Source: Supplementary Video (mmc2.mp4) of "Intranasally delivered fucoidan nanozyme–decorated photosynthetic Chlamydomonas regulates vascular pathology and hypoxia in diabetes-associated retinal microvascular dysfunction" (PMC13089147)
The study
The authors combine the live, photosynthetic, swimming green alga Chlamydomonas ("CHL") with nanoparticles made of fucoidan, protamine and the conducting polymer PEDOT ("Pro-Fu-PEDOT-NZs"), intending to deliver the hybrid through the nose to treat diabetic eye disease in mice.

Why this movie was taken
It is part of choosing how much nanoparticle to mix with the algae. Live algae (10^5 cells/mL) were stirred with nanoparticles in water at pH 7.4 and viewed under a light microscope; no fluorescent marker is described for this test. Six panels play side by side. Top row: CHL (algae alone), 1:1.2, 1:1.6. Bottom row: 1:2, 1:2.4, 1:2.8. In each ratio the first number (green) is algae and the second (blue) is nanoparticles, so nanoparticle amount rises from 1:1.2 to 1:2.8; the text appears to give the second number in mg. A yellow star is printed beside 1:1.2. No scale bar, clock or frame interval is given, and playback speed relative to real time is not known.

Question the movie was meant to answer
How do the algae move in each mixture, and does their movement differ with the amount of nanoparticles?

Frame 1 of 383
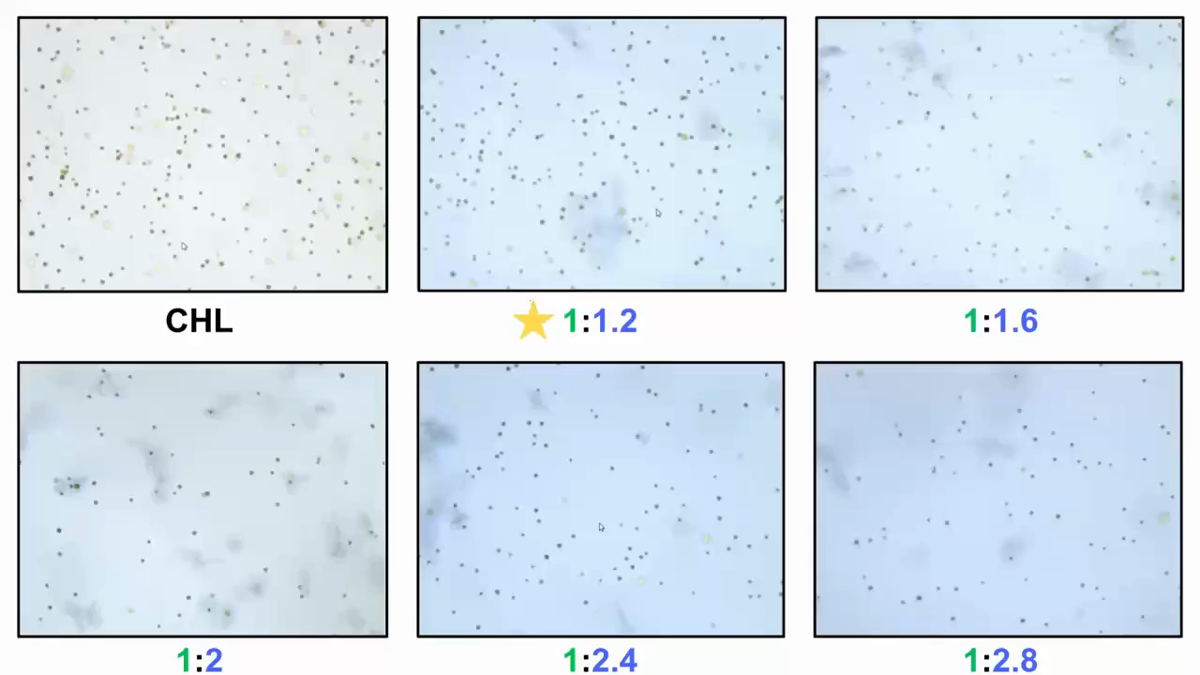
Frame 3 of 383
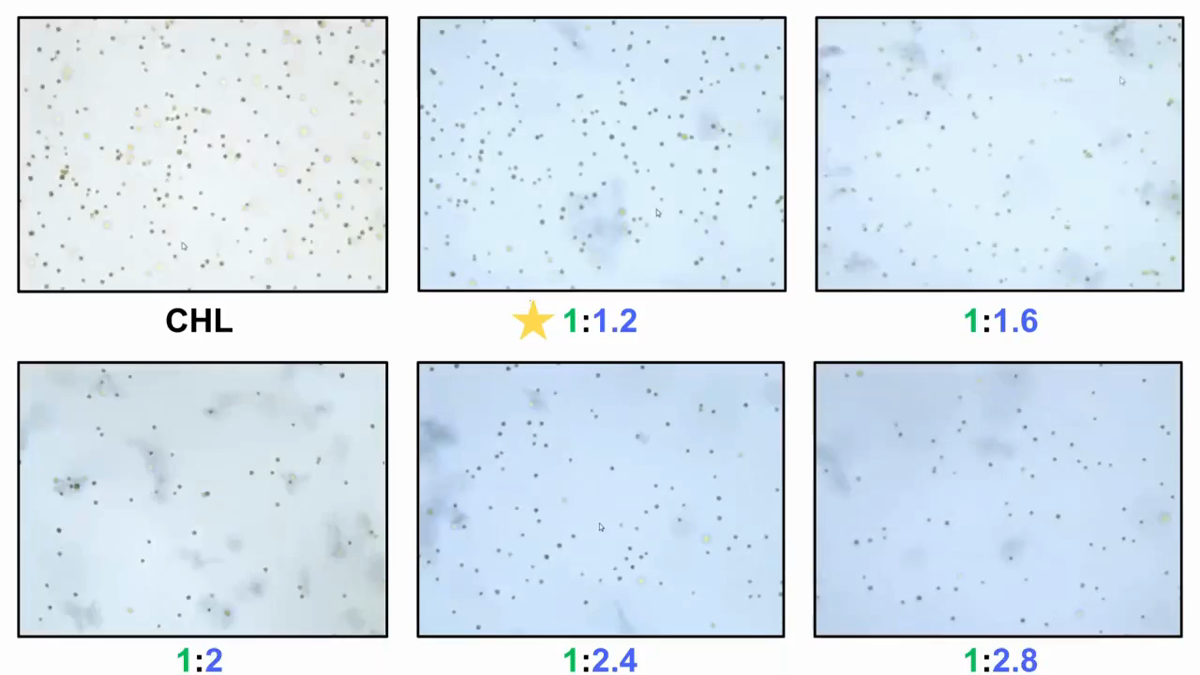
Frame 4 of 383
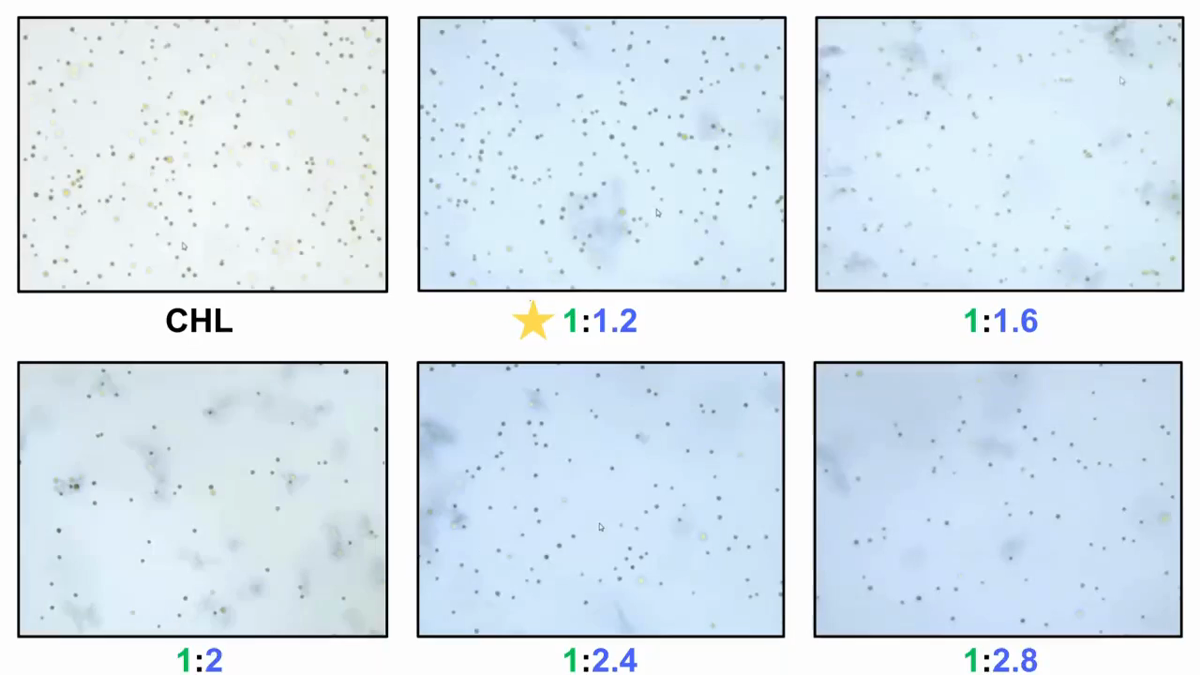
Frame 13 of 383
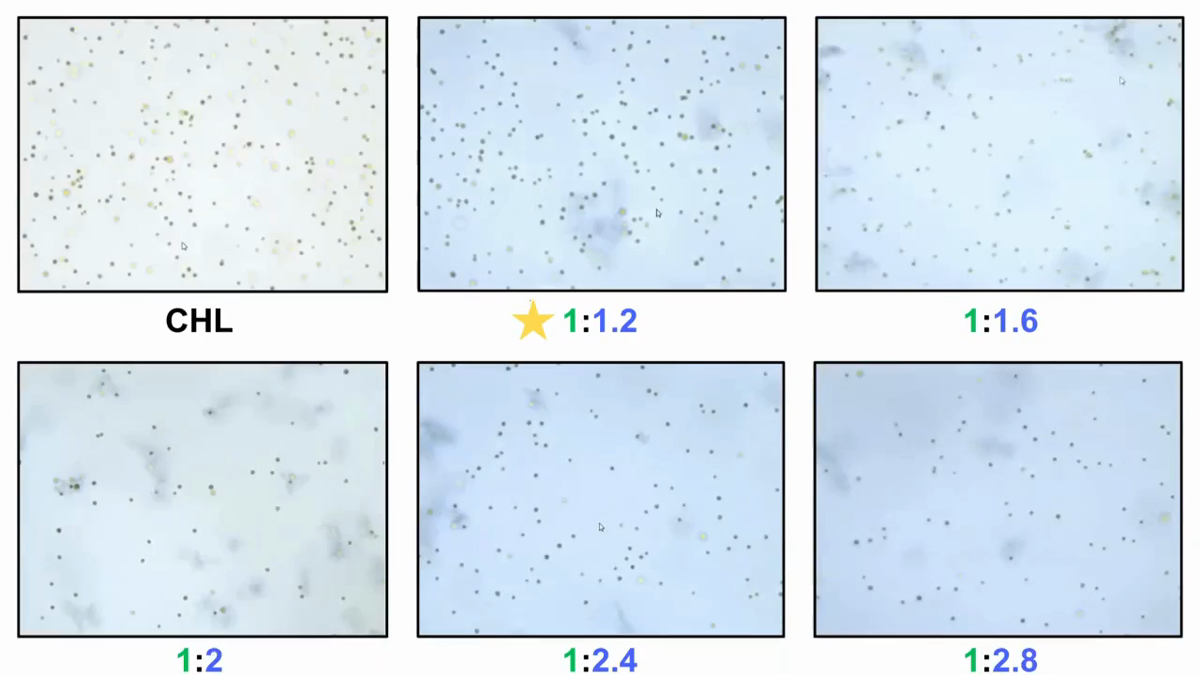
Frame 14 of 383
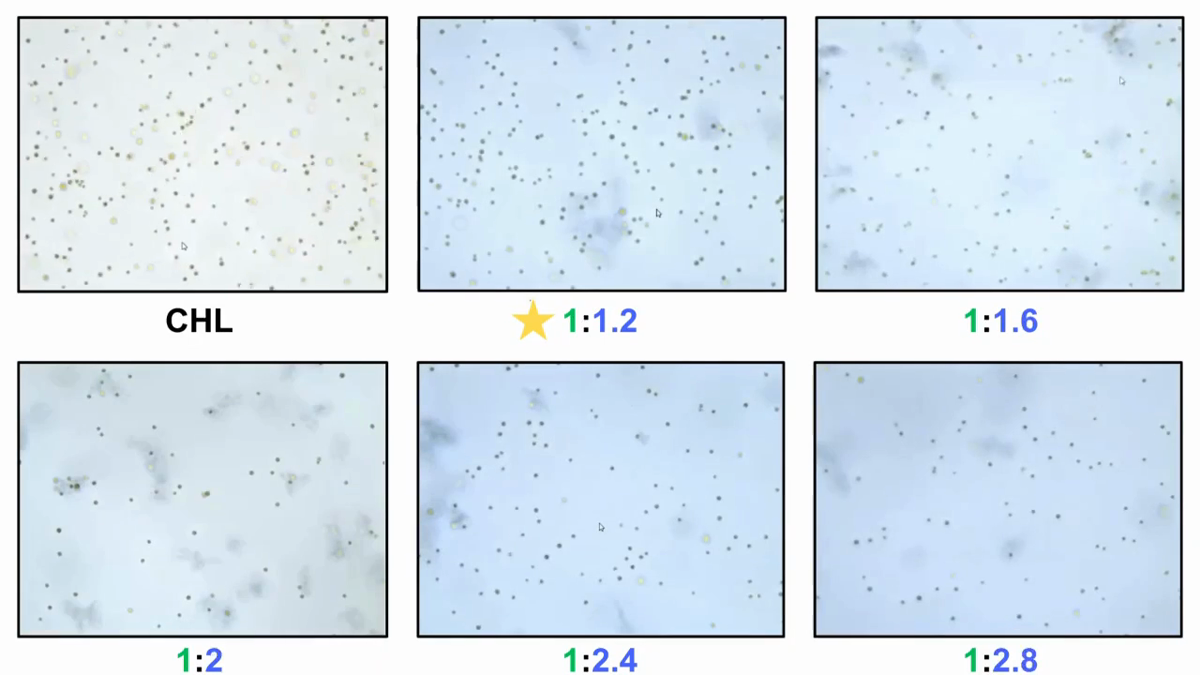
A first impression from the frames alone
Swimming share follows the colour balance of each field better than the nominal nanoparticle dose. Seen: the algae alone have the most neutral to warm background and the largest swimming share (about four in five by my notes). The 1:2 field is the most neutral of the mixtures and has the next largest share (about one in five). The other four mixtures have backgrounds shifted to shorter wavelengths and only about one cell in ten swims. Nominal dose does not give this order. Established: Chlamydomonas flagella stick to glass more strongly in blue than in red light (PMC7759384), and PEDOT can absorb longer visible wavelengths. Guess: the light reaching the cells, filtered by particles or set differently at the microscope, may switch on flagellar adhesion, so some immobility would be optical rather than toxic. The main alternative is camera white balance. With one field per ratio, the match could be chance.

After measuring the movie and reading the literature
Field colour does not explain stuck algae
In this one movie most algae mixed with nanoparticles are still, including at the dose the authors chose, and the blue-to-red tint of each view does not rank how many swim among the five mixtures.

The decisive tests could not be run: no lamp spectrum or white balance is recorded, no cells are switched between red and blue light, and there is one field per ratio. What follows is about six fields.

Chlamydomonas swims with two flagella and can also stick by them to glass. The first reader saw that algae alone, in the most neutral field, swim most; that 1:2, the next most neutral, is second; and that four bluer mixtures barely swim. They guessed that bluer light makes flagella stick.

The two ends are real. Of detected cells, 84% move in algae alone (12455 of 14895), 33% in 1:2 (1748 of 5324) and 12-17% in the other four mixtures. The tint extremes are also as described. Projected paths agree by eye.

The claim that swimming follows colour balance fails. Across five mixtures the rank correlation is 0.05-0.10, and it reverses among the four without 1:2. With five mixtures, the most neutral would also swim most one time in five by chance (inference). Within fields, movers and still cells lie on nearly the same tint, or movers on slightly bluer ground, though this test is weak. Recorded red is cut equally in 1:2 and 1:1.2, while blue in four mixtures exceeds the algae-alone field. That points to gain or lamp settings, not to absorption alone.

Two measurements go the other way. Recorded blue level, chosen afterwards, loosely follows stillness (rho about 0.7, calculated by hand), and aggregates absorb slightly more red than blue. I therefore leave the light idea at about 4-5%.

What marks out 1:2 is a shortage of still cells, not extra swimmers: 26 movers per field, as in 1:1.2, but 53 still against 159. Away from aggregates 54% of its detections move, against 15-18% in the other mixtures; near them 16% do. More clumping of particles, or a different focus or settling time, could explain this. One field cannot choose.

The plainer result concerns the paper. It reports robust motility at 1:1.2, with a fall at higher amounts put down to aggregation, and stars that ratio in Fig. 1b, without counts. In the field shown, only 14% of detections move at 1:1.2, like three of the four higher doses. Particles turn the cells' surface charge from -14 to +11 mV, so electrostatic sticking is reasonable but untested. The nearest light study used pure blue against pure red; the nearest cationic-coating study found slowing, not arrest. Nothing new about light is established here.

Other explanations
1. Filtered or bluer light switches on flagellar adhesion, about 5%. For: adhesion is stronger in blue than red; 1:2 has the lowest recorded blue of the mixtures and most swimming. Against: that work compared 470 with 671 nm narrow bands at equal flux; all six panels keep strong blue and 84% of CHL detections still move; R/B fails in the mixtures. Linear red is 16-31% below CHL (about twice the drop seen in raw pixel values), too modest to resemble the published contrast. Pixel values are not photon flux.
2. The 1:2 outlier is a field or preparation difference (focus height, time since mounting, less settling on glass), about 50%. For: very few still cells off aggregates (15.6 per field), movers equal to 1:1.2; positions of 42 early still detections are about 0.6 occupied at frame 300, against 0.91-0.95 in the other mixtures. Against: focus and timing not recorded.
3. In 1:2 more particle mass is clumped, leaving less free to bind cells, about 30%. For: largest aggregate area; 70% of still detections within 8 px of aggregates covering 29% of the field, movers 28%. Against: one field; aggregate texture may count as still cells.
4. Dose-graded toxicity, about 10% as the main pattern. For: movers per field tend to fall with dose. Against: total cells fall too, and share is flat in four of five mixtures.
Rivals 2 and 3 concern only the 1:2 outlier.

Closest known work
Nearest: PMC7759384 (opened): Chlamydomonas flagella adhere more strongly in blue (470 nm) than red (671 nm) at equal flux. Same: the proposed mechanism. Different: narrow bands, force measurement, no particles. What is left as new: nothing on light is established by this movie.
PMC12021028 (opened): restates blue-induced adhesion and red detachment; FMG1 regulates adhesion. No particles.
PMC7435244 (opened): cationic chitosan/iron-oxide coat on Chlamydomonas slows it from 109 to 56 um/s but cells swim; channels were treated with Pluronic against nonspecific sticking. Same: cationic coating of a negative wall. Different: no dose ladder, no loss of most swimmers.
PMC12254743 and PMC11733022: seen in search results only, not opened.

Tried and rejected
Share, movers per field and still per field against colour and dose, with and without the two outliers: no R/B order within mixtures. For movers per field, dose gives rho 0.83 and colour 0.67 on six panels. Excluding aggregate areas: 1:2 remains an outlier, now larger; rank results unchanged. Converting to linear light assuming sRGB: same order, and it corrects my earlier 6-15% red drop, which was in encoded values. Within-field tint of movers vs still cells: no difference in the predicted direction beyond 0.0005. Mouse cursor as a white reference: inconclusive at this size. Shares in a check include the frozen end and are too low; replaced by a check. A higher detection threshold moves 1:2 from 0.28 to 0.33 in that run and leaves CHL first and 1:2 second.

